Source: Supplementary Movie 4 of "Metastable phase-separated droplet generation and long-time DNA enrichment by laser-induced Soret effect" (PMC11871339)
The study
The authors use a focused infrared laser (1064 nm) to heat a spot on an ITO-coated glass surface under a microscope. The temperature gradient draws dextran (DEX) towards the hot spot (Soret effect), and they use this to make DEX-rich droplets in a cell-free aqueous mixture of DEX and polyethylene glycol (PEG). They then test how such droplets behave and can be handled.

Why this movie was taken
To record a droplet already made by the laser while it is irradiated again, successively. The sample is the PEG-rich upper phase of a DEX 6 wt.% (Mw 550,000) and PEG 2.6 wt.% (Mw 35,000) mixture; no DNA is listed. Single-panel phase contrast, with no fluorescent marker shown; the paper describes DEX-rich domains as dark in phase contrast. The field is a square about 33 µm wide (100 × 100 pixels). Playback is 5× real time; the frame interval and laser on/off times are not stated. A small green mark at the lower right of the first frame is not explained.

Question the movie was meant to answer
How, if at all, does a laser-made droplet respond to further laser irradiation?

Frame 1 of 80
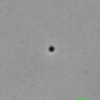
Dextran and PEG are water-loving polymers that demix when crowded together, giving a cell-free model of the liquid condensates that organise cytoplasm without membranes. The sample is the PEG-rich phase taken from such a mixture. It should sit close to its coexistence boundary, still holding dissolved dextran, so a modest local enrichment can push it into separating. The infrared laser supplies that push: the ITO coating absorbs light and heats a spot, and dextran drifts up the temperature gradient, either directly or probably because PEG leaves the hot zone and creates a gradient that drives dextran inward.

Here one dextran-rich droplet, about 2 µm across, already stands alone in an otherwise uniform PEG-rich medium. Its dense polymer makes it dark in phase contrast, and its round outline and sharp edge fit a liquid whose interfacial tension, though typically very low in these mixtures, is enough to round it up. No satellite droplets are visible nearby, so demixing is confined to this site.

The experiment asks whether renewed heating feeds this droplet with more dextran, moves it, deforms it or dissolves it. A single frame cannot show whether the laser is on, or whether the droplet is stable or slowly shrinking.

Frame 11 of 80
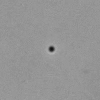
The droplet holds steady: it keeps its diameter, darkness, round outline and position to within frame-to-frame flicker, and no new dextran-rich domain appears around it. Over this interval dextran is neither visibly joining the droplet nor escaping into the PEG-rich medium. That fits a droplet close to local equilibrium with its surroundings, although slow exchange of these large, sluggish chains could go unnoticed over so short a time.

A free droplet this small should jitter by Brownian motion, so its fixed position hints that something restrains it. It may be resting on or wetting the glass, or, if the beam is on, held by optical or thermal forces. These frames cannot separate those options.

The unexplained mark at the field's edge disappears partway through without any response from the droplet. If it signals a change in laser state, the droplet has not visibly reacted yet, so this stretch serves best as a baseline.

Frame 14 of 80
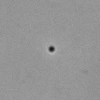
The dextran-rich droplet is still unchanged: its diameter, round outline and position hold, and no new domain separates from the PEG-rich medium. Its core looks marginally paler and its rim slightly less even in the latest frame, but this is a single-frame difference no larger than the flicker, so it cannot be read as dextran leaving or the interface deforming.

The medium within a few micrometres of the droplet is very slightly brighter in this latest frame, by more than it varied before. That could be the first trace of heating, although video compression can also produce so faint a change.

Up to this point the steadiness adds a little weight to the idea that the droplet is near equilibrium with its surroundings, with no visible net gain or loss of dextran. With the laser timing unknown, the frames cannot say whether it was simply persisting unheated or was being heated too weakly to respond.

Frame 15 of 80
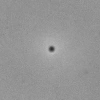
The laser has probably just come on at the droplet, and the surrounding PEG-rich medium is the first to respond. Between these two frames a diffuse bright zone springs up around the droplet, falling to half strength about 5 to 6 µm out and to background near 10 µm, while the droplet's diameter and position hold. Warm solution expands and its refractive index falls, which should look bright here, where index-rich dextran is dark. In the paper's companion recording of droplet formation, a similar brightening also switches on before any droplet exists, so it does not need one. Heat crosses a few micrometres in well under a millisecond, whereas chains this large need seconds or more, so heating can explain so abrupt a change better than polymer redistribution. PEG leaving the hot zone could add to it later, and stray laser light could mimic it.

The droplet's core is also paler, but warming or added background light would do that without any loss of dextran.

If this is laser onset, the earlier steadiness was probably a laser-off baseline, making attachment to the glass likelier than optical or thermal trapping as the reason the droplet stayed put.

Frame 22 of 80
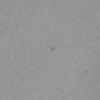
The droplet loses most of its dextran contrast within a few frames of the bright zone appearing, so renewed irradiation, if that is what the bright zone marks, seems to disperse it rather than feed it. It pales first at nearly constant width, then dwindles to a faint smudge about 1 µm across. Heating itself lowers contrast: in the paper's companion recording a spontaneously formed droplet also fades inside such a zone and partly returns when it clears. The fairer test is the latest frame, where the zone has almost cleared and only a remnant with about 15% of the original darkness is left. Most of the dextran has therefore probably mixed back into the surrounding solution, because heating shifted the local balance toward a single phase or flow carried polymer away. Specks elsewhere in the field stay equally sharp, which argues against a general focus change, but a droplet that lifted or flattened on the glass would also pale.

The bright zone strengthens and widens as the droplet fades, weakens by about a third two frames before it clears, and leaves a faint, broad glow. This slower course may reflect polymer redistribution added to the heat, or a change in laser power.

The remnant stands out nearly twice as strongly once the bright background has gone, either because contrast recovers on cooling or because dextran is regathering.

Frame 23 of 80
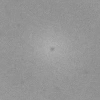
The PEG-rich medium has probably been heated again: the bright zone returns around the remnant within one frame, falling to half strength nearly 6 µm out, while the field edges darken slightly, probably as the phase-contrast counterpart of the bright centre. A second abrupt onset at the same site fits successive irradiation, with the previous frame falling in a laser-off gap. Heat can build up and drain away this fast, but chains of this size could hardly redistribute over several micrometres within one frame unless the frame interval is long. The sudden part of the zone therefore probably reports heat, leaving polymer redistribution to explain only its slower changes, though stray laser light remains possible.

The dextran-rich remnant stays put, about 1 µm across, and has neither grown nor vanished. Its slightly paler core matches the brighter surroundings, and its changed outline is within noise, so dextran loss or gain cannot be read yet. The remnant's survival through the gap shows that dispersal was incomplete. Whether this new exposure dissolves it or feeds it remains open.

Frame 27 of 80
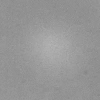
The last of the dextran-rich remnant has lost its separate identity under renewed heating. It is clear just after the bright zone returns, gone one frame later, and still absent three frames on, so this is more than flicker. Dextran probably mixed back into the surrounding solution. A remnant about 1 µm across should disperse faster than the original droplet, because its chains have less distance to diffuse and its surface is large for its volume. No fragment moves off sideways, though lifting out of focus or spreading thinly on the glass would also hide it.

The bright zone brightens and widens slightly as the remnant goes, then holds steady, as expected if the laser stays on and heat input balances loss, perhaps with some polymer displaced. No dark domain forms within it, so any dextran being drawn inward is not yet enough to demix visibly. The response to this exposure therefore looks like dispersal, not feeding, so far. Whether dextran regathers when the zone clears would test whether it remains nearby.

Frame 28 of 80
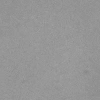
The heated solution has probably cooled, and no dextran-rich droplet is left behind. The bright zone collapses within one frame, most likely because the laser has gone off, and the medium at the former droplet site now matches its surroundings. The first gap in irradiation still showed a remnant here, so the second exposure seems to have finished the dispersal. With the bright background nearly gone, glare can no longer be hiding a compact droplet, although one that has lifted out of focus or spread thinly on the glass could still be missed.

So abrupt a collapse fits heat draining away. A faint glow does remain, much weaker, broader and flatter than the hot zone and reaching roughly 8 µm out, like the one left after the first exposure. Slower relaxation of displaced polymer would explain it, as would residual warmth spreading through the solution and glass, so a small polymer contribution to the bright zone stays possible.

Cooling has not brought immediate demixing. The released dextran is probably still nearby but too dilute to separate or to show in phase contrast, and one frame may be too short for it to regather.

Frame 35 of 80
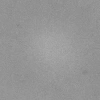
Dextran demixes again as the solution cools, forming a loose cluster of tiny domains rather than one droplet. The site is bare just after the bright zone clears, but the first dark specks emerge one frame later, and several, each under about 1 µm, then strengthen and persist across roughly 5 to 7 µm around the former droplet site. Dextran had therefore probably stayed locally enriched while heat kept it mixed, and cooling let it nucleate at several points. Similar small domains also appear around heated spots after the laser goes off in the paper's companion recordings. Specks elsewhere in the field keep their sharpness, so gradual refocusing is an unlikely explanation. The new domains have not merged into one drop. Some hold their places while at least one shifts, or is replaced, by about 1 µm, so they may be too far apart to meet or partly anchored to the glass.

The bright zone then returns and the specks disappear within one frame, probably marking a third exposure. Such small domains could dissolve quickly, but the brighter background may also mask them.

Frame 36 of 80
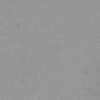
The solution has probably cooled again, and the cluster of small dextran-rich domains has not survived this exposure. The bright zone clears within one frame, as it did after the second exposure, yet the specks that had formed around the former droplet site are not back in their places. My suggestion that the brighter background was merely masking them therefore looks weaker. Domains this small, with little dextran to lose and a short distance for it to diffuse, probably dissolved during even a short exposure.

The dextran has probably not gone far, since long chains spread slowly. A patchy darkening about 3 µm across lies at the centre of the heated area, weak but above background. It fits polymer that is still locally enriched, and perhaps already starting to demix at new points rather than at the old ones. If the pattern of the last gap holds, distinct small domains should appear there over the next few frames; if they do not, the dextran has probably become too dilute to demix.

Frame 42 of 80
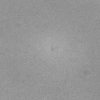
Dextran demixes again once the solution cools, as the previous gap predicted. The faint central darkening resolves within a frame or two into three specks, each under about 1 µm, which recur around the old droplet site until the next heating. A second round of this in the same place makes chance refocusing less likely. It suggests that the dextran stays locally enriched while hot, then separates at several points as the solution cools. The cluster now spans only about 3 µm, less than before, perhaps because the brief third exposure spread the polymer less. The three specks keep nearly the same places, to within about half a micrometre, and do not merge, as expected of separate domains that are restrained or slow to meet.

The bright zone then returns abruptly, probably marking a fourth exposure. This time one dark speck, about 1 µm across, is still visible inside it. It is at least as dark as any speck was before heating, although heat lowers contrast, and it lies roughly 0.6 µm from the nearest earlier one. Newly gathered or merged dextran is therefore at least as likely as a domain that has simply not yet dissolved. Thermal drawing-in is one route; optical trapping is another, since a focused laser can hold and fuse much larger dextran-rich droplets (PMC4390863).

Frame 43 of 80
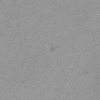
The solution has probably cooled again, and this time the dextran-rich domains have outlasted the heating. As the bright zone clears within one frame, the dark speck seen inside it remains in the same place, about 1.2 to 1.4 µm across and rounder than before. Two much fainter specks also stand where two of the cluster's specks stood before this exposure, so they probably survived it too, or formed again at once at the same points. The idea that every exposure simply disperses dextran now looks too general.

The main domain is more than one and a half times as dark as any single speck was in the cool solution before this exposure. Loss of the bright background cannot explain that difference, because both were seen without it. Dextran has therefore probably concentrated into one domain, by being drawn toward the hot spot, by merging with a neighbouring speck, or by optical trapping at the laser focus. The exposure was also brief, which would limit dissolution. The local area as a whole is no darker than before, so this looks more like collecting dextran already nearby than adding much new material. Persistence or enlargement over the coming frames would favour real gathering.

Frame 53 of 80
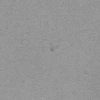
The main dextran-rich domain persists and probably gathers a little more dextran while the solution stays cool. The bright zone does not return in these frames, yet the domain holds its place, stays about 1.2 to 1.5 µm across and becomes roughly a quarter darker before levelling off. Losing the bright background cannot explain darkening within this gap, and specks elsewhere in the field do not sharpen with it. Dextran left enriched around the site probably continues to condense into the domain, although any growth in width is within the flicker.

Two smaller, fainter companions sit about 1.6 to 1.7 µm from it in different directions. Both are present from the start of this gap and keep their places, so the group is a fixed trio, although either can blur into a streak or be hard to see in a single frame.

The three domains do not merge, and the companions do not visibly shrink to feed the larger one. Slow exchange of these long chains, or attachment to the glass, could keep them apart. Persistence without heating suggests near-equilibrium with the local solution, as for the original droplet.

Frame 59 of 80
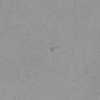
The three dextran-rich domains simply persist in what is probably still cool solution, with no sign of renewed heating. The largest one holds its place and its width of about 1.2 to 1.5 µm, and it no longer darkens. The gain in dextran earlier in this gap has therefore levelled off. A plateau would fit the local supply of excess dextran running down as the domain nears balance with the PEG-rich medium.

Of the two smaller companions, each about 1.6 to 1.7 µm away, one stays as faint as before and the other becomes slightly darker in the last few frames, possibly taking up a little more dextran. That one alternates between a separate speck and a streak reaching toward the largest domain. This comes and goes between frames, so it cannot be read as a liquid bridge or the start of fusion. Free liquid droplets this close would be expected to meet by Brownian motion and coalesce, given enough time. That they stay apart at fixed positions adds some weight to attachment to the glass, although the real time elapsed is unknown.

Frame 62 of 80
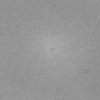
Two short bursts of renewed heating probably erode the dextran-rich domains. The bright zone returns around the group, weakens and largely clears one frame later, then comes back stronger and wider, which fits a fifth and sixth exposure.

The two companions do not fade together. The one that had been slightly darker weakens in the first burst and is barely detectable in the brief gap, while the other is still there in both frames, much as before. Neither can be seen under the second burst. They had little dextran to lose and probably dissolved, but the bright background could still be masking them in this last frame. Merging with the largest domain is less likely, because that domain did not grow or darken; it is about a quarter paler in the gap than before heating.

The largest domain keeps its place but, under the second burst, fades to less than half its earlier darkness in a spot of about 1 µm. The brighter surroundings may exaggerate this, yet the paling already seen in the gap suggests real dextran loss. These frames fit small domains being lost before a large one, although the order of the two companions shows that size is not the only factor. Unlike the fourth exposure, these bursts show no gathering of dextran. The next clearing should show what survives.

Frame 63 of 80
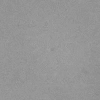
The largest dextran-rich domain has survived this burst, so the heating was probably too brief to dissolve it completely. As the solution cools, the bright zone collapses within one frame to a faint, broader glow, and the domain remains at the same site as a compact spot about 1 to 1.2 µm across. It looks slightly broader than it did under heating, but that is within the flicker, so it does not show regathering of dextran.

The domain stays about as pale as it was under heating, at less than half the darkness it had before the two bursts. Since the bright background is mostly gone, the fading was not just glare, and a real loss of dextran is likely. Neither companion has returned, which supports their having dissolved and not simply been masked. Their dextran may still be mixed nearby, and in an earlier gap new specks needed at least a frame to appear, so their absence now does not rule out renewed demixing.

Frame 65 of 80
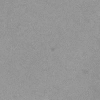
The surviving dextran-rich domain persists as the solution finishes cooling. The last diffuse brightness around it clears, and the domain holds its site and its width of about 1 to 1.3 µm. It stands out a little more darkly in the latest frame. That could be dextran released during the bursts condensing back onto it, as it seemed to after the fourth exposure. However, the domain looked no darker one frame earlier, so this is a single-frame difference close to the flicker, and loss of the residual bright background would add to it.

The two smaller companions have still not reappeared, although nothing bright now hides their places. This strengthens the view that they dissolved. Dextran returning from solution would probably join an existing domain more easily than nucleate a new one, but a few more cool frames are needed to see whether this domain really regrows.

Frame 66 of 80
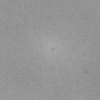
The solution around the surviving dextran-rich domain has probably been heated again, in what would be a seventh exposure. The bright zone returns within one frame and falls to half strength about 5 to 6 µm out. This cuts short the cool interval, so whether released dextran was condensing back onto the domain stays unanswered.

The domain itself is still there, at the same site and about 1 to 1.2 µm across. It has therefore not dissolved at the onset, much like the remnant at the start of the second exposure, which disappeared one frame later. It looks paler and slightly elongated, but added background brightness and noise at this size can explain both, so neither dextran loss nor deformation of the interface can be read yet.

If size-dependent dispersal is right, a domain this small should fade within a few frames of sustained heating. Survival or darkening while the zone stays bright would instead favour dextran being drawn in.

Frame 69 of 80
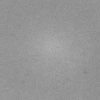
The surviving dextran-rich domain has probably dissolved under sustained heating, as size-dependent dispersal predicted. It is a distinct spot as the bright zone returns, a barely detectable smudge one frame later, and absent from its site for the next two, with no fragment moving aside. The remnant at the start of the second exposure was lost on much the same schedule. The shorter bursts left this domain pale but present, so exposure length, along with size, probably decides whether a domain survives.

The bright zone strengthens and widens slightly while the domain fades, then holds, suggesting the laser stays on and the temperature profile has nearly settled. Nothing dark gathers at its centre, which argues against visible feeding by inward-drawn dextran while the solution is hot. Glare could still hide a very faint domain, and defocus remains possible. If dextran stays enriched but mixed here, specks should reappear a few frames after cooling.

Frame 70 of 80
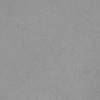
The solution has probably cooled again, and no dextran-rich domain remains at the site. The bright zone clears within one frame, and the medium where the surviving domain sat now matches its surroundings. Glare can therefore no longer be hiding a compact domain, which strengthens the reading that the seventh exposure dissolved it, although defocus or thin spreading on the glass could still conceal one.

This repeats the bare site left by the second exposure, whereas the shorter fifth and sixth bursts left a domain behind. That supports exposure length as a deciding factor, though the domain was also already small when this heating began.

No central darkening rises above the flicker, unlike the patch seen straight after the third exposure, so any dextran still enriched here is mixed and too dilute to show. After the second exposure the first specks appeared only in the following frame, so their absence now is not yet informative. Their return would mean the dextran stayed local; continued blankness would suggest repeated heating has diluted it below demixing.

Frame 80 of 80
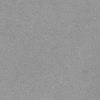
The dextran released by the last exposure does not demix again. The solution stays uniform at the former droplet site for ten frames, with no bright zone to suggest renewed heating. After the second and third exposures, specks appeared within one or two cool frames, so this longer blank suggests that repeated heating and diffusion have diluted the dextran below the level needed to separate. Specks elsewhere in the field are as sharp as at the start, so general defocus is unlikely; domains too small to resolve cannot be excluded.

Across the movie, successive irradiation dispersed this laser-made droplet in steps. Large domains paled and shrank, small ones were lost sooner, and local dextran enrichment allowed partial regrowth, once probably helped by heating itself, until it ran out. Heating does not always end this way: in the paper's companion recording, a spontaneously formed droplet of similar starting size survived longer exposures, recovered after each one and ended darker, ringed by small domains. Dispersal and inward gathering of dextran therefore probably compete. Beam position, power, exposure length and the state of the surrounding solution could decide which wins, and none is known here.

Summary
Dextran and PEG demix above a threshold composition, so a PEG-rich solution near that threshold can hold a small dextran-rich droplet, a cell-free model of a membraneless condensate. One round droplet about 2 µm across stayed stable and fixed in place through frame 14, where a very faint surrounding brightening may mark the first heating. From frame 15 a diffuse bright zone, half as strong about 6 µm out, switched on and off around it about seven times, probably marking laser heating, although laser timing is not given. The droplet faded to a remnant with about 15% of its original darkness by frame 22, which vanished during the second exposure (frames 23–27). Small dextran-rich domains demixed again within a frame or two of cooling (frames 29–34 and 36–41), suggesting that released dextran stayed nearby. During the brief fourth exposure (frame 42) dextran apparently concentrated into one domain, darker than any speck before it, and two fainter companions persisted beside it through frame 59. Two short bursts (frames 60–63) more than halved the main domain's darkness and removed the companions. The main domain disappeared under longer heating (frames 66–69), and nothing distinct returned by frame 80, probably because the dextran had become too dilute. Real times cannot be given because the frame interval is unknown.

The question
The movie answers this largely. The droplet responds to what is probably further irradiation by losing contrast, shrinking and finally disappearing, most likely by dissolving; it shows no lasting growth and does not move away. Frames 15–22 show the first loss, 23–28 the loss of the remnant, 29–43 partial regrowth between exposures and one gain in a domain, 60–65 partial survival through short bursts, and 66–70 the final loss, with no return by frame 80. Fading while hot is not proof of loss, because heating itself lowers contrast, so the cool frames carry the evidence. Unchanged specks elsewhere argue against defocus, but lifting or thin spreading of the droplet itself could still mimic dissolution. The paper's companion recording of a spontaneously formed droplet is a useful comparison: it faded while heated but recovered after each exposure and ended darker, with small domains around it. The authors' caption attributes the final disappearance here to a balance between mixing and the induction of new droplets by the laser. The movie fits that, but does not show what sets the balance.

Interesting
1. Dextran seems to regather where it dissolved: specks appeared near the old site in two gaps, at different positions each time. The site may keep a short-lived memory because long chains diffuse slowly. Moderate to high confidence, as similar domains appear after laser-off in companion recordings. Fluorescent dextran and varied gaps between exposures would test this; regrowth should fail after long gaps.

2. The same heating may both gather and disperse dextran. One domain became more than one and a half times as dark as its predecessors across a one-frame exposure (frames 41–43), whereas longer exposures cleared the site. Exposure length alone is not the rule, since the spontaneous droplet survived much longer heating. Low to moderate confidence, from very few domains. Timed pulses on droplets of known size, with beam position recorded, would show when gathering, merging or optical trapping beats dissolution.

3. Three domains within about 2 µm of each other stayed separate and fixed through frames 43–59. They may be attached to the glass, or so close to equilibrium that coarsening is slow. Low confidence, because elapsed time is unknown. Polymer-passivated glass and z-stacks would test this; unattached domains should wander and fuse.

